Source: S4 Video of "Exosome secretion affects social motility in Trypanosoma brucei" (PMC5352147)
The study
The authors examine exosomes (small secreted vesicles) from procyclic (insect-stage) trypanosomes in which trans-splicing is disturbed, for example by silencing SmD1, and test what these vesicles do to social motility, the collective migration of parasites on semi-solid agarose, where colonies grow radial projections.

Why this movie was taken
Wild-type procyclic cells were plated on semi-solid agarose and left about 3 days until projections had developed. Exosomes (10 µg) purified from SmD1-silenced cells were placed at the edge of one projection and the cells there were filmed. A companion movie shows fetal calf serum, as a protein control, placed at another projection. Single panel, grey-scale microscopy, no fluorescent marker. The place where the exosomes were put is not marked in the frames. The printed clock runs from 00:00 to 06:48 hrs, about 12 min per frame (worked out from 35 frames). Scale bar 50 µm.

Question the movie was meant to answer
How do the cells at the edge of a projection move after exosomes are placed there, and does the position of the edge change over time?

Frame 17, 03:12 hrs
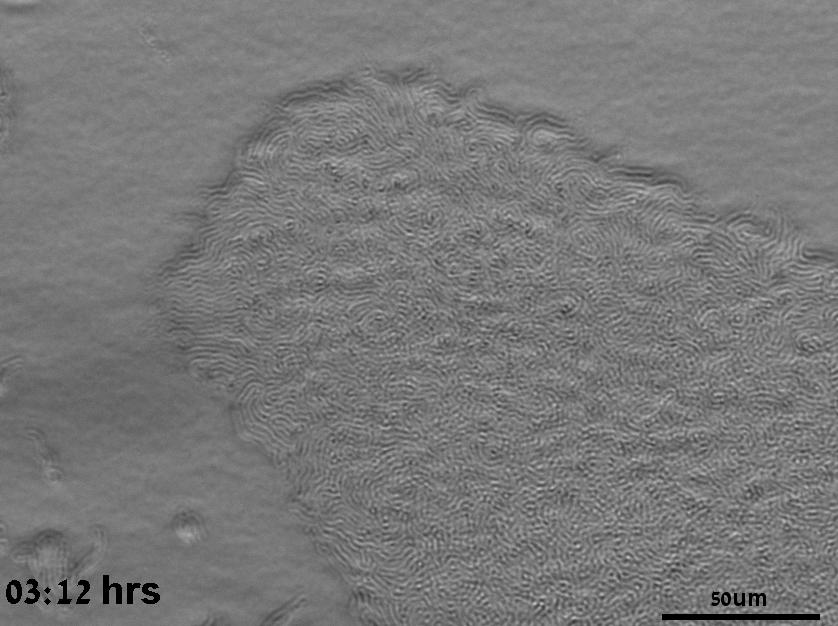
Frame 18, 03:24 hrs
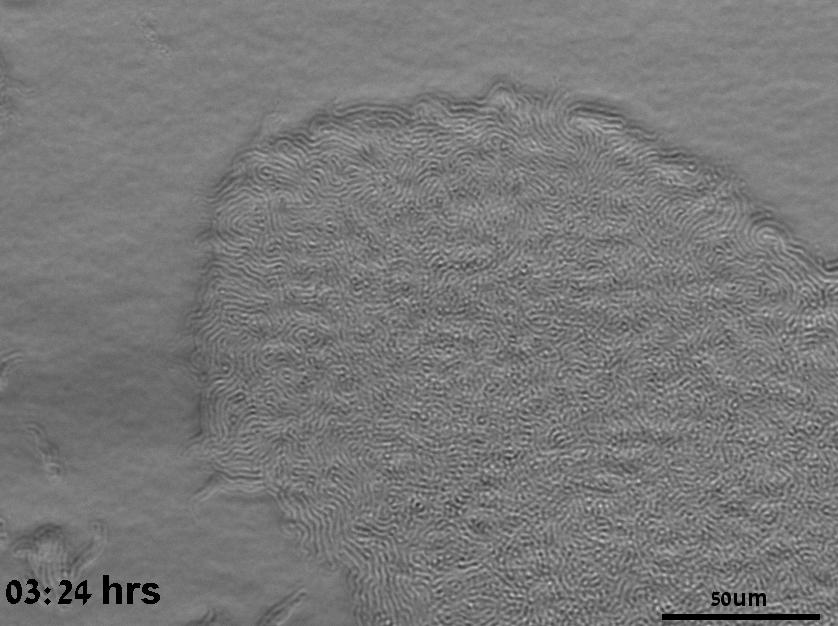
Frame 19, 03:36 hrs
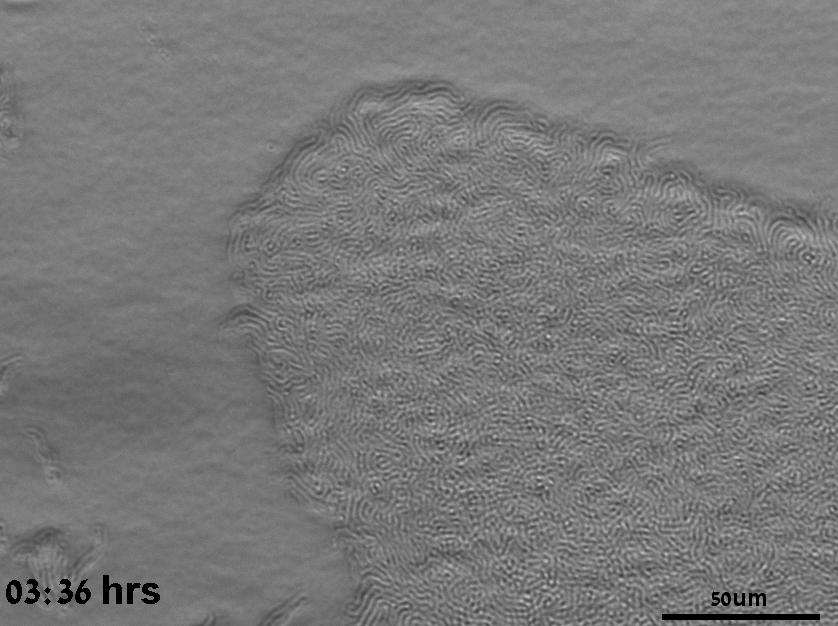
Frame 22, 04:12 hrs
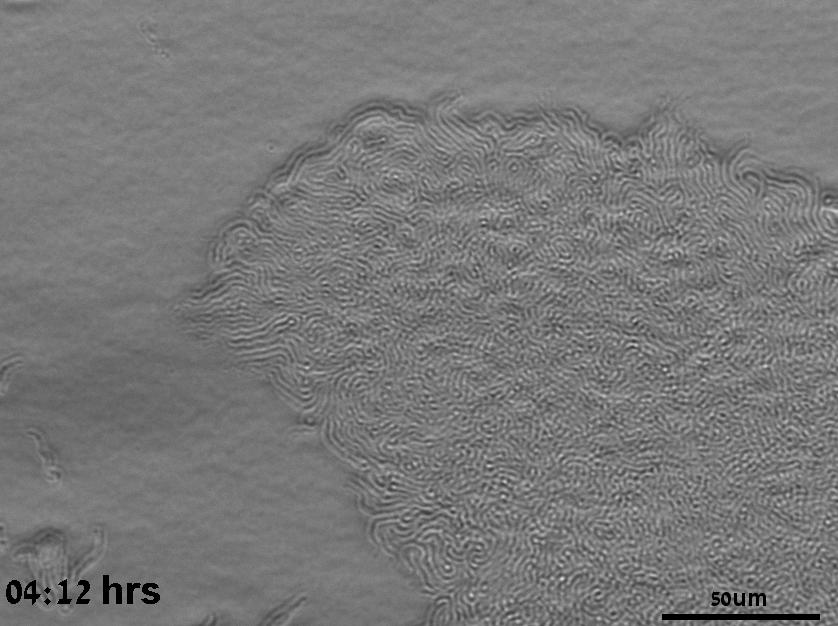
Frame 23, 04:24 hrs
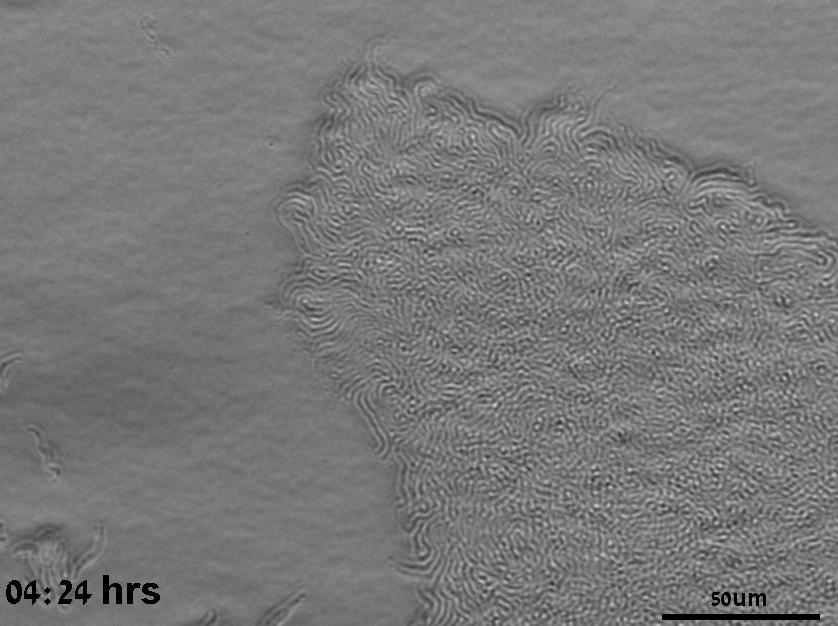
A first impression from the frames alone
The crowd retreats in sudden jumps separated by pauses, possibly stick-slip of the liquid edge. Seen: large losses end at about 03:12, 03:36, 04:24, 05:12 and 06:12, each within about one 12-min interval. Between them the edge only reshapes or holds, as from 05:12 to 05:48. Isolated cells keep their places, so the stage did not drift. Inference: a smooth chemical gradient acting on independent swimmers would more simply give gradual retreat. Jumps suggest a film edge that is pinned and then slips, or collective switching of cell direction. The notes describe the losses but not this rhythm.

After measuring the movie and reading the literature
Uneven retreat, but no proven stop-and-go rhythm
After vesicles from stressed parasites were added, the edge of one trypanosome crowd pulled back unevenly, with large losses and partial re-advances, but the steps cannot be told apart from random ones in a film with a frame only every 12 minutes.

The test that would settle this, imaging at seconds per frame with the liquid film marked, does not exist for this movie, and no second retreating projection was available to measure in the five other movies opened. What follows concerns one projection over 18 intervals.

Procyclic trypanosomes spread over agarose as a crowded, fluid layer. Here a projection meets exosomes, spreads for about three hours, then gives ground. The first reader saw losses in five jumps separated by pauses and suggested a liquid edge that sticks and slips.

The retreat is real. After registration on static debris, covered area falls from about 25,000 to 8,100 µm². Four of five named losses are large, and they stand out on the chain-facing side as retreats of 17-27 µm. The fifth, to 03:12, depends on the outlining threshold, and a larger loss to 04:48 was missed.

The rhythm is not shown. Area shrinks in 13 of 18 intervals. Step sizes form one broad distribution (p=0.99), and the five biggest losses make 74% of the net loss against 72% for random steps. The chain-facing side alone gives the same answer (p=0.19; share 92%, null median 84%). The main named pause, 05:12-05:48, is gain, loss, gain. Only one interval is clearly quiet over the whole border. This meets the first reader's own criterion for refutation, with the caution that noisy stick-slip would escape my tests.

Some measurements go the other way. Individual rows hold still for four frames more often than shuffled steps predict, at a borderline p=0.054, including the upper head at 05:12-05:48. Upper and lower left side tend to step together (r=0.47, p=0.05). And the retreat is not a smooth trend with independent wobble: residuals persist too long for that, and fit irregular accumulating steps.

The best reading is therefore an uneven retreat of a fluid border, with re-advances, sampled too rarely. Edge cells moving out and back and uneven tip motion within a fluid border are already in print. What drives the retreat, and what happens between frames, is untested. The serum edge is less mobile, but its geometry differs, so it does not isolate an exosome effect.

The source paper reports advance then retraction, with stills only; its Figs 10 and 11 show plate-scale avoidance, not edge motion. By eye, some Fig 12A time labels do not match the movie clock.

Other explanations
A. Stick-slip or local pinning of the film edge (about 15%).
For: the border is a fluid-gel-air line (PMC7987620). 14 of 720 four-frame row-windows stay within 3 µm; the hold excess is borderline (p=0.054). Row 525 stays in a 17 µm band from 04:24 to 06:12 while row 240 recedes about 98 µm. In lysate control S9 one stretch of an advancing front slows, then speeds up.
Against: re-advances, no bimodality, no burstiness. The mean position of the lower-left side is not held: it steps by -13 to +16 µm in the same period. Nothing marks the film.

B. Collective switching of cell direction (about 5%).
For: upper and lower left side tend to step together (r=0.47).
Against: left and top do not (r=0.14); PMC7987620 saw no swimming-direction bias in advancing tips. Cell direction cannot be read at 12 min.

C. Stage shift, focus or segmentation (about 3% as the main cause).
For: real vertical jitter; threshold sensitivity at 03:12.
Against: the other four named losses survive three thresholds and registration.

D. Liquid loss or drainage (about 7% as cause of the unevenness; open as cause of the retreat).
For: streams left behind after drops bud off are reported to retract (PMC7987620).
Against: no liquid measured here.

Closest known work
Nearest: PMC7987620 (opened). Same: trypanosome projections bounded by a fluid-gel-air border, uneven tip speed (0-1 mm/h hourly; 0-4 µm/min in 15-min recordings), troughs receding slightly, streams retracting after drops bud. Different: no exosomes, no test of retreat rhythm.

PMC2813273 (opened, passages): side-edge cells move out and back; tips advance at a steady 2.3 µm/min. No retreat from a deposit.
PMC5352147 (source, opened): same movie, advance then retraction, no kinetics in what I read.
PMC11653114 and PMC13489481 (opened, passages): colony shape measures; agent model with a phenomenological liquid boundary. Neither passage set treats retreat.
PMC8807625, PMC7426175 (not opened, abstracts): pH taxis; attraction to bacteria. PMC4667246 (not opened, abstract): contact-line stick-slip in evaporating droplets.

Left as new: only a frame-by-frame measurement of one retreating projection; no established new phenomenon.

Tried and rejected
- Burstiness, normality, post-jump and autocorrelation tests on area and on the chain-facing side: none significant; low power at the real step SD.
- Smooth trend plus independent wobble: not favoured by residual autocorrelation; replaced by irregular accumulating steps.
- 'Distant stretches are uncorrelated', from single rows in a check: narrowed after a check, where upper and lower left side give r=0.47, p=0.05.
- Pinned lower-left side: row 525 stays in a 17 µm band, but the mean of the lower-left rows steps by up to 16 µm.
- S3: late area-step SD 131 µm² against 1307 in S4; late row SD 2-5 µm against 7-15. S4 is more mobile, but front length, geometry and contrast differ, and S3 early rows reach 12 µm.
- S5 untreated tip: about 15 µm per 10 min, SD 4-7, 0-1 reversals of 29 per column; different scale and an advancing front.
- S3 registration after about frame 14 failed. S9 row 300, and row 350 at first, locked onto debris. S8 stage jump near frame 61. S4 frames 1-16 excluded because groups join and leave the outline. A check failed with a code error and was rerun as a check.

